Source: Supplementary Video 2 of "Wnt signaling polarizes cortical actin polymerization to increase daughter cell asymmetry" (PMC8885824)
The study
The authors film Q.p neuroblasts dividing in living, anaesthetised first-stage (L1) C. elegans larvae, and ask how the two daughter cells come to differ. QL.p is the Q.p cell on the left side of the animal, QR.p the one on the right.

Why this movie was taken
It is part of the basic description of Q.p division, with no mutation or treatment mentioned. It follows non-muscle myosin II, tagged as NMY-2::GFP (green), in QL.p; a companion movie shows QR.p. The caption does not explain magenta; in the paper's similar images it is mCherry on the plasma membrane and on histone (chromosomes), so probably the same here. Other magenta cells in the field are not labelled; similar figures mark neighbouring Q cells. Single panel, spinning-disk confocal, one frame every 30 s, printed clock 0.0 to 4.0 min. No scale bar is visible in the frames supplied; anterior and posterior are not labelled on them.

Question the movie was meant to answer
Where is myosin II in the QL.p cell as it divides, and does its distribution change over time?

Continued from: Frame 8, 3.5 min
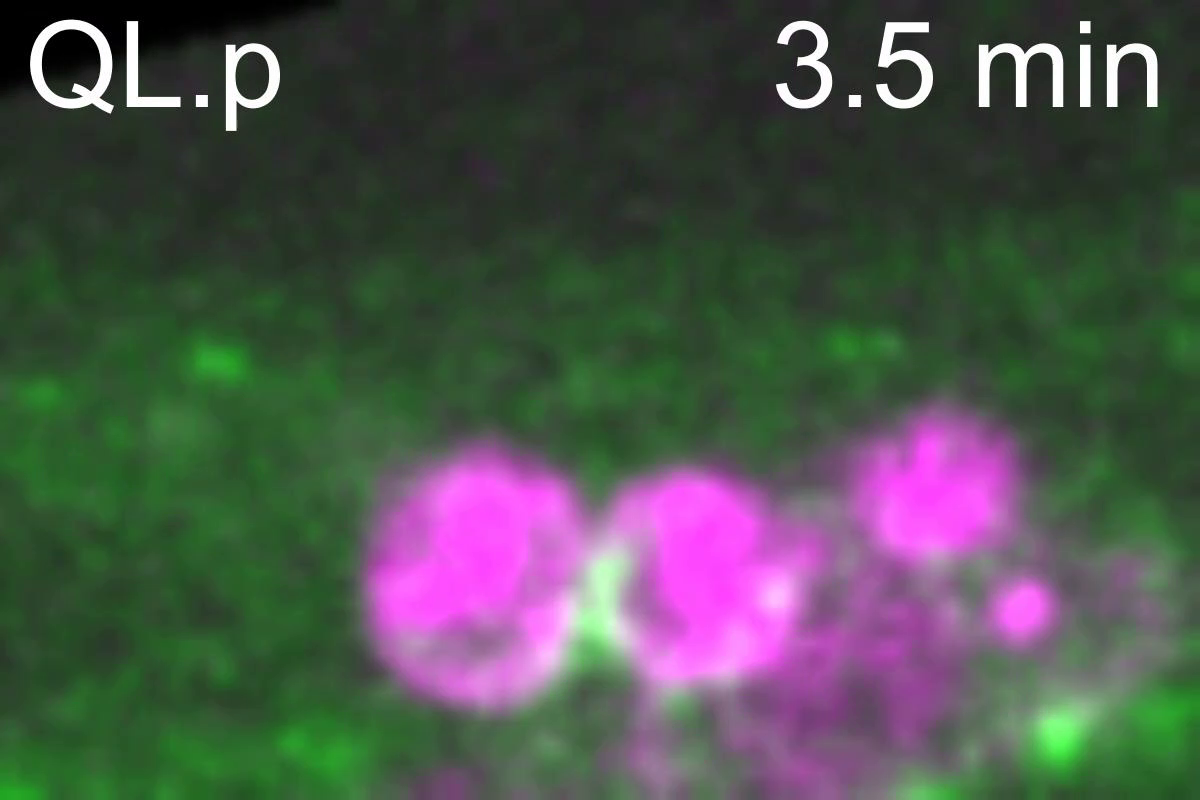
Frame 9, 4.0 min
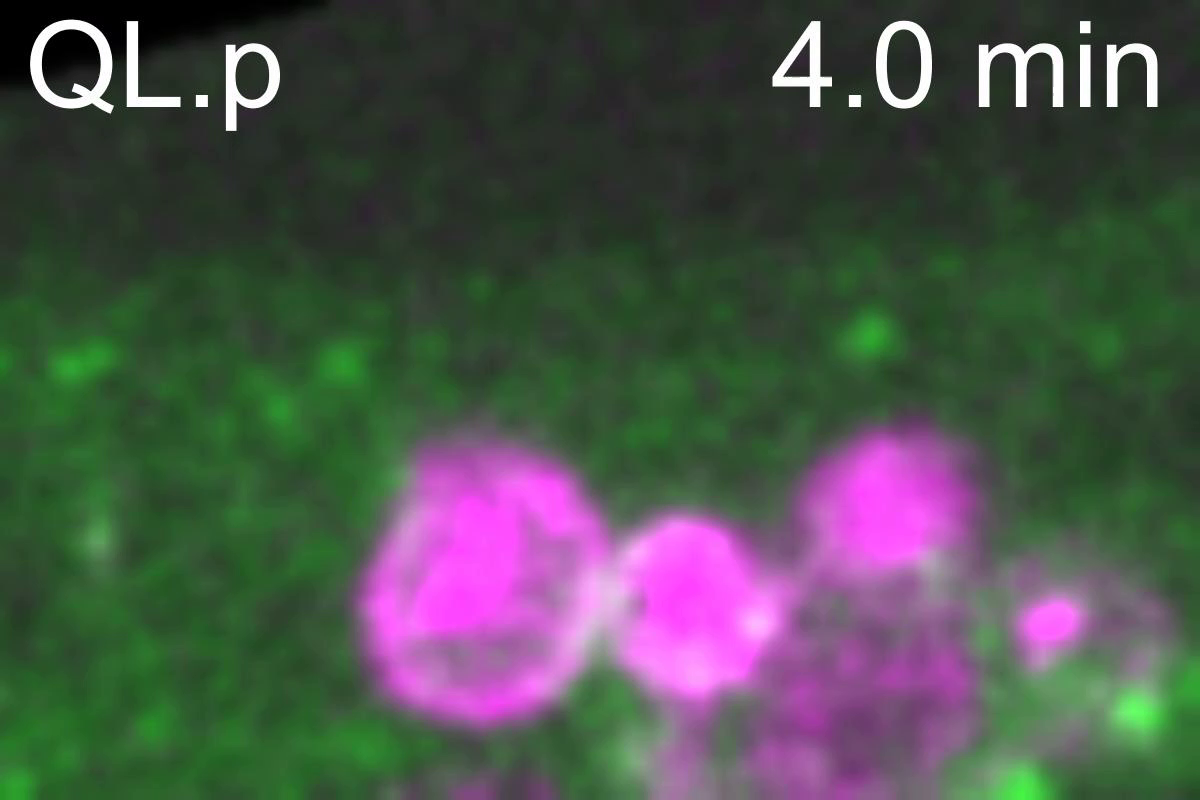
QL.p has produced a clearly unequal pair of daughters, and its cytokinetic myosin continues to disperse. The strip of NMY-2 between them has faded to about a third of its signal half a minute ago, as expected when a closed ring is dismantled, though abscission still cannot be judged.

The larger daughter, presumably Q.pa, now shows a distinct membrane around a chromatin mass and ample cytoplasm. In the smaller one, presumably Q.pp, chromatin fills most of the outline. The ratio of section areas is back to about 1.7, close to its value at 3.0 min, which supports the reading that the near-equal sections half a minute ago came mainly from a changed focal plane. Cytoplasm passing through an unsealed bridge cannot be excluded.

The spot on the smaller daughter's outer side persists, so it is not mere flicker, but it remains local and late, and foci nearly as bright lie elsewhere in the animal. Across this movie, NMY-2 goes from patchy cortex, with a brief bias toward the future larger half, to equatorial ring and then disperses, without sustained polar enrichment. That argues against polar squeezing of the smaller half. In other work Q.p also shows no significant NMY-2 asymmetry, yet temperature-sensitive nmy-2 mutants make its daughters less unequal (PMC11125515), so myosin matters without visible polarity. Here the size difference opened while the ring closed, which fits late expansion of one half. A contribution from spindle position remains possible, since the spindle was not followed directly.

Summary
QL.p uses one motor, non-muscle myosin II, first as a patchy layer around the rounded cortex and then as a contractile ring that splits the cell into unequal sisters. At 0.0–0.5 min the chromosomes form a plate near the cell centre and NMY-2 is scattered around the cortex. By 1.0 min the plate forks as anaphase probably begins, and NMY-2 brightens near one end of the plate and over the half that will become larger. The chromatid sets are clearly apart at 1.5 min. At 2.0 min a thick NMY-2 band bends one side inward, while the opposite side is weaker. Both sides ingress at 2.5 min, and by 3.0 min the ring has narrowed to a neck near mid-cell. The myosin merges and halves at 3.5 min and is a faint strip by 4.0 min, as expected for ring disassembly; abscission is not shown. The two halves have nearly equal sections through 2.0 min (at most 1.1 to 1), then about 1.6 to 1.7 at 2.5, 3.0 and 4.0 min, with a dip at 3.5 min that is probably a focal shift. From earlier lineage work, the larger sister is presumably Q.pa and the smaller Q.pp, which is fated to die.

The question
NMY-2 distribution does change. It is patchy around the cortex (0.0–0.5 min), favours the future larger half and one end of the plate (1.0 min), occupies both sides of the furrow (1.5–2.5 min), concentrates at the neck (3.0 min), then fades between the daughters (3.5–4.0 min). At 1.0 min the pole of the future larger half carried about twice the NMY-2 of the other pole, but by 2.0 min the two matched. The companion QR.p movie also shows a bright patch beside the future larger side before the furrow forms, with no lasting enrichment at the smaller pole.

The movie answers the question clearly for this cell in this plane, and partly for QL.p in general. It shows no sustained polar enrichment, in agreement with averaged line scans of Q.p (PMC11125515), though weak or out-of-plane differences could be missed. It does not establish what causes unequal size. Polar squeezing of the smaller half is unlikely. The plate and early furrow lay near mid-cell, so late expansion of one half fits better than a plane misplaced from the start, but the spindle was not marked.

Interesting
1. Asymmetry emerges during ring closure. Between 2.0 and 2.5 min the future larger half extends at its outer pole and gains about a quarter in section area, while its sister loses about a tenth. Cytoplasm may flow toward a softer pole, actin may push that membrane outward, or the spindle may shift late. The companion QL.p actin movie shows F-actin rich at the expanding pole. The timing is fairly sure, the mechanism uncertain. Volumetric imaging with spindle-pole and membrane markers, plus laser cuts of each polar cortex and loss of branched actin, would separate these.

2. The ring starts lopsided, clearly from 2.0 to 2.5 min, before both sides meet near the middle. The bright stretch at 1.0 min lay partly off the equator and had dimmed by 1.5 min, so it may not be the same structure. Neighbour contact or spindle tilt could bias the ring. I am moderately sure, since one optical section can mislead. End-on ring imaging in several animals, with RhoA and anillin reporters, would test it.

3. A bright spot, possibly NMY-2, sits on the smaller daughter's outer side at 3.5–4.0 min, and a fainter one already lay there at 3.0 min where a round neighbour touched it. It could be residual cortical myosin, a contact site or another cell's signal, since foci nearly as bright occur elsewhere in the animal. My confidence is low. Q.p-specific NMY-2 tagging and longer filming, with and without CED-3 caspase, would show its owner and any link to death.

